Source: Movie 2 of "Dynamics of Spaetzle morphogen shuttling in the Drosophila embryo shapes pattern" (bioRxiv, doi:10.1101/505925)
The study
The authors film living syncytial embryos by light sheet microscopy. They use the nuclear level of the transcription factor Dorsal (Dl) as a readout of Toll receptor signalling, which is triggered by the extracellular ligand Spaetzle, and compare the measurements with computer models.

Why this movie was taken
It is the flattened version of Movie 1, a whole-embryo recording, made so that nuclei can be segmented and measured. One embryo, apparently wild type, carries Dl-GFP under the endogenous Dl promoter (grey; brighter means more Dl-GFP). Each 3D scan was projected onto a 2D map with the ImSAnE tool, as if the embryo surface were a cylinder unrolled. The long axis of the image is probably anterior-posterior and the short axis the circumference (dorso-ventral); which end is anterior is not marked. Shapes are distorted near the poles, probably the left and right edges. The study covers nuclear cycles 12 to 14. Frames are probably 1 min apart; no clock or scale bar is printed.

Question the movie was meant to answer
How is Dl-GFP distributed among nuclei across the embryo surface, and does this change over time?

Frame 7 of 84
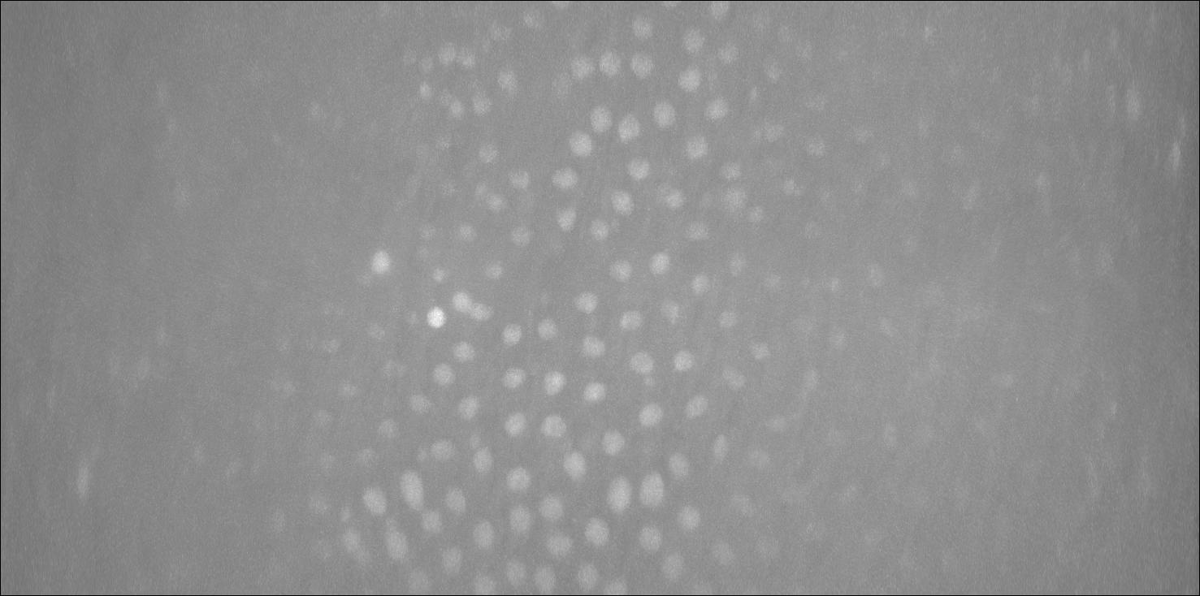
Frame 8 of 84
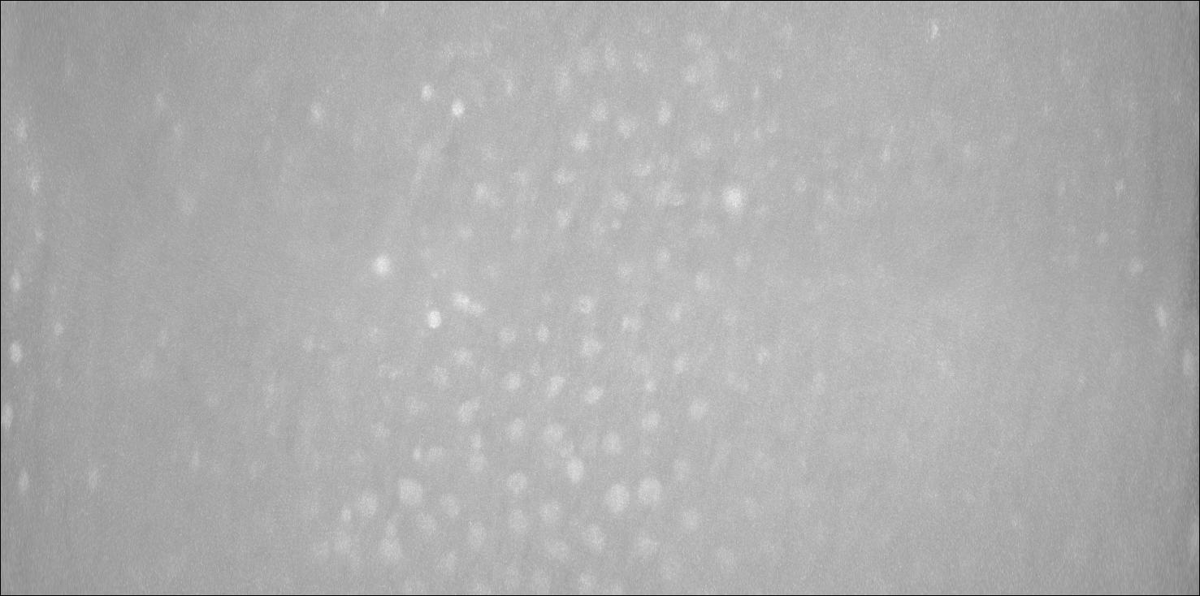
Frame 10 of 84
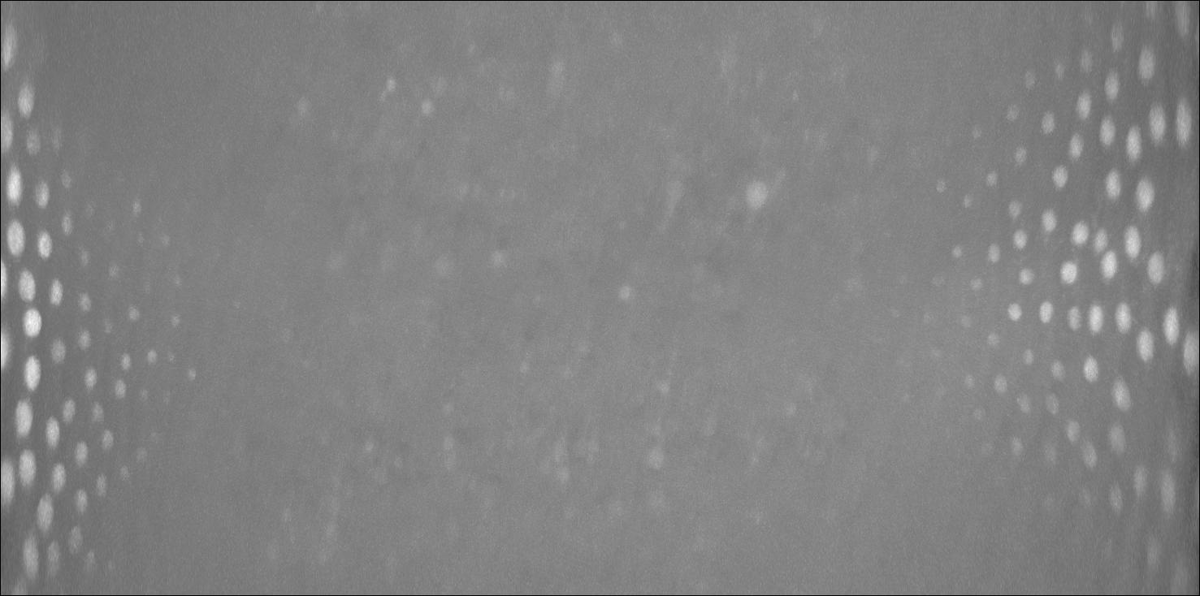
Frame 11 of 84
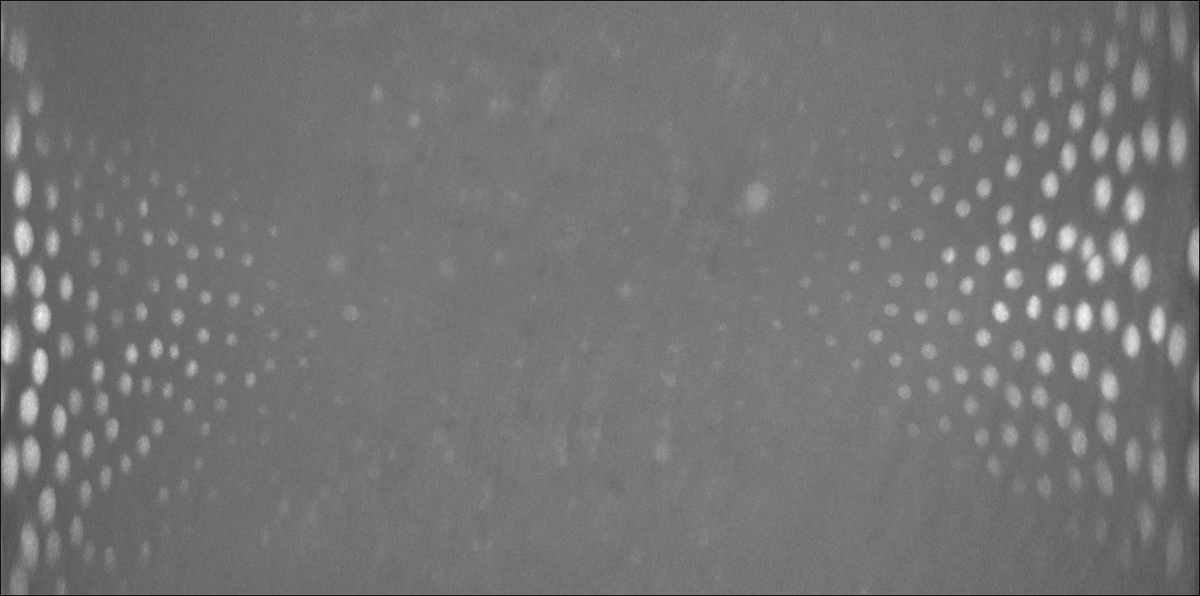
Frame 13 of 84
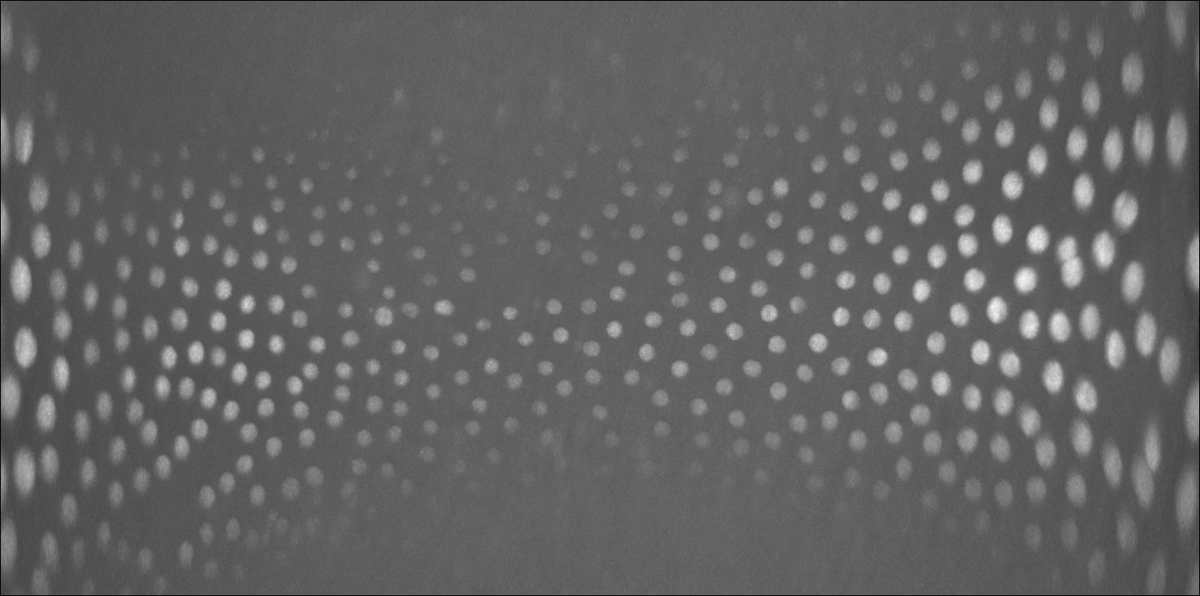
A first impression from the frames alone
Flank patches that retain Dl reappear in the same places at successive mitoses. Seen: larger or brighter nuclei persist on one flank at two separate places in frames 7-8, again in frames 21-22, and as two sharply bounded groups in frames 41-43. A weaker patch on the opposite flank stands out in frames 8, 21-22 and 40-41. The notes treat these mainly as the place where the wave arrives last. Inference: compact patches with abrupt edges that recur fit heritable nuclear clones or fixed cortical defects better than a smooth wave delay. The nuclei look large and blurred, so a deeper position is another possibility.

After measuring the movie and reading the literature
Late-dividing nuclei recur at the same spots
In one fly embryo, small groups of nuclei enter division a few minutes after their neighbours at three successive divisions in the same places, and in one of three strong groups the number of late nuclei about doubles each time, which could mean lateness is inherited but does not prove it.

Tests the inherited-lateness claim needs and does not have: tracking of each nucleus through mitosis, a DNA marker, raw depth, and a second embryo. None can be done from these files. What follows is one embryo.

Dorsal leaves nuclei when their envelope opens at mitosis, so a nucleus still bright after its neighbours fade is entering mitosis late. By the durations in Fig. 1D, the three mitoses seen are 11, 12 and 13. The first reader saw bright patches recurring in place, and the pixels confirm it. With a smooth wave fitted and removed, 7/126, 14/226 and 20/316 nuclei are strong late outliers at frames 8, 22 and 42; none is early. Late nuclei lie 19-27 px from those of the previous mitosis, against about 105 px for shifted copies of the pattern (p<0.001). A ventral group, missed by the reader, contributes to this test.

Doubling is clean in one of three patches. At a fixed cut, P2 has 1, 4 and 8 late nuclei at frames 8, 22 and 42; a second early nucleus is visible but below the cut. P1 has 3, 6, 4 and the ventral patch 2, 2, 4. The patches hold 6/17, 12/26 and 16/29 of the nuclei above the cut, so many late nuclei lie elsewhere.

Patch nuclei are wider than neighbours before mitosis 12 (by 14-22%) and 13 (7-16%). Among all late nuclei, 5/7 and 7/12 exceed the 95th percentile of the rest, but 0/4 in NC11, and the overall correlation is weak. One ventral nucleus looks like two fused daughters at frames 12-13.

My best reading, at about 60%, is that lateness runs in small nuclear families; extra or damaged chromosomes are a plausible, untested cause. A fixed faulty spot of cortex (about 25%) would also delay twice as many nuclei each cycle and is not excluded. Depth is less likely, because flank patch nuclei stand out only when neighbours lose Dorsal, though raw depth was unavailable. Display rescaling cannot create differences within one frame, and Movie 3 shows similar outliers from the same recording. Fallout was not enriched at the patches.

The source passages and figures I opened do not report this; frames between cycles were discarded and nuclei averaged. The nearest opened paper, PMC5374399, shows persistent fused nuclei in haploid mutants, none in 1,015 wild-type nuclei; PMC13197460 shows clustered failures whose daughters are expelled. Ten searches of open papers found no recurrent late groups in wild type. Histone-RFP with Dl-GFP, tracked through NC11-14, would decide it.

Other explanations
1. Fixed cortical or cytoplasmic defect delaying whatever nuclei sit there: about 25%. For: same place each time; if a constant area delays all its nuclei, 2-4-8 follows too. Against: enlarged nuclei, on-time nuclei directly adjacent. Not excluded.
2. Smooth wave delay alone: under 5%. Against: z up to 36 after the wave fit, next to on-time nuclei.
3. Deeper or out-of-focus nuclei: about 10%. For: one surface, fitted at the last time point, was used for all frames; a few outliers, such as the blob at (734,198) in frames 8-9, look isolated and may be this. Against: P2 and P1 have lower or equal contrast than neighbours in interphase and exceed them only when neighbours lose Dl. But V nuclei are also slightly brighter in NC12 interphase, and P2's low ratio partly reflects its dorsal position. Raw depth untested.
4. Display stretching: explains the rise of flank contrast at mitosis, not within-frame ratios.
5. Crowding: spacing equals or slightly exceeds that of neighbours; not supported.

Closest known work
Nearest opened: PMC5374399 (passages). Same: live embryos, nuclear fusion in syncytial cycles giving larger 2n-4n nuclei that persist. Differs: mh haploid mutant, no collisions in 1,015 wild-type nuclei, fusions at metaphase/anaphase of different nuclei, and no recurrent late groups in the passages read.
PMC13197460 (passages). Same: local clusters of defective nuclei near mid-embryo, telophase delay, at all temperatures tested. Differs: defective sisters are expelled rather than late again.
PMC3566930 (passages): asynchrony and fallout in fixed mof mutants; no lineages.
PMC9259616 (passages): cricket cycle length follows density; says Drosophila nuclei share one period within a cycle.
PMC3813724: abstract only, mitotic wavefronts.
From memory, not opened: Sullivan 1993 (anaphase delay in individual nuclei), Edgar 1986 (local N:C control), Deneke 2016 (Cdk1 waves).
Left as new: recurrence of late, enlarged nuclei at the same sites over three mitoses in one apparently wild-type embryo.

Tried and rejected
Fallout as the patches' fate: NC14 gaps are not enriched within 60 px of patches (8-12% of gaps vs 13% of area). Weak test, since most detected gaps are ordinary lattice spaces.
Rising Dl import in late nuclei: dropped because Movie 2 is rescaled per frame.
Enlargement as a feature at every cycle: fails in NC11 (0/4).
Doubling as a general rule: holds in 1 of 3 patches.
Movie 1 as a repeat: unresolvable. The bright right-pole cluster in Movie 1 frames 20-22 is probably pole cells (inference).

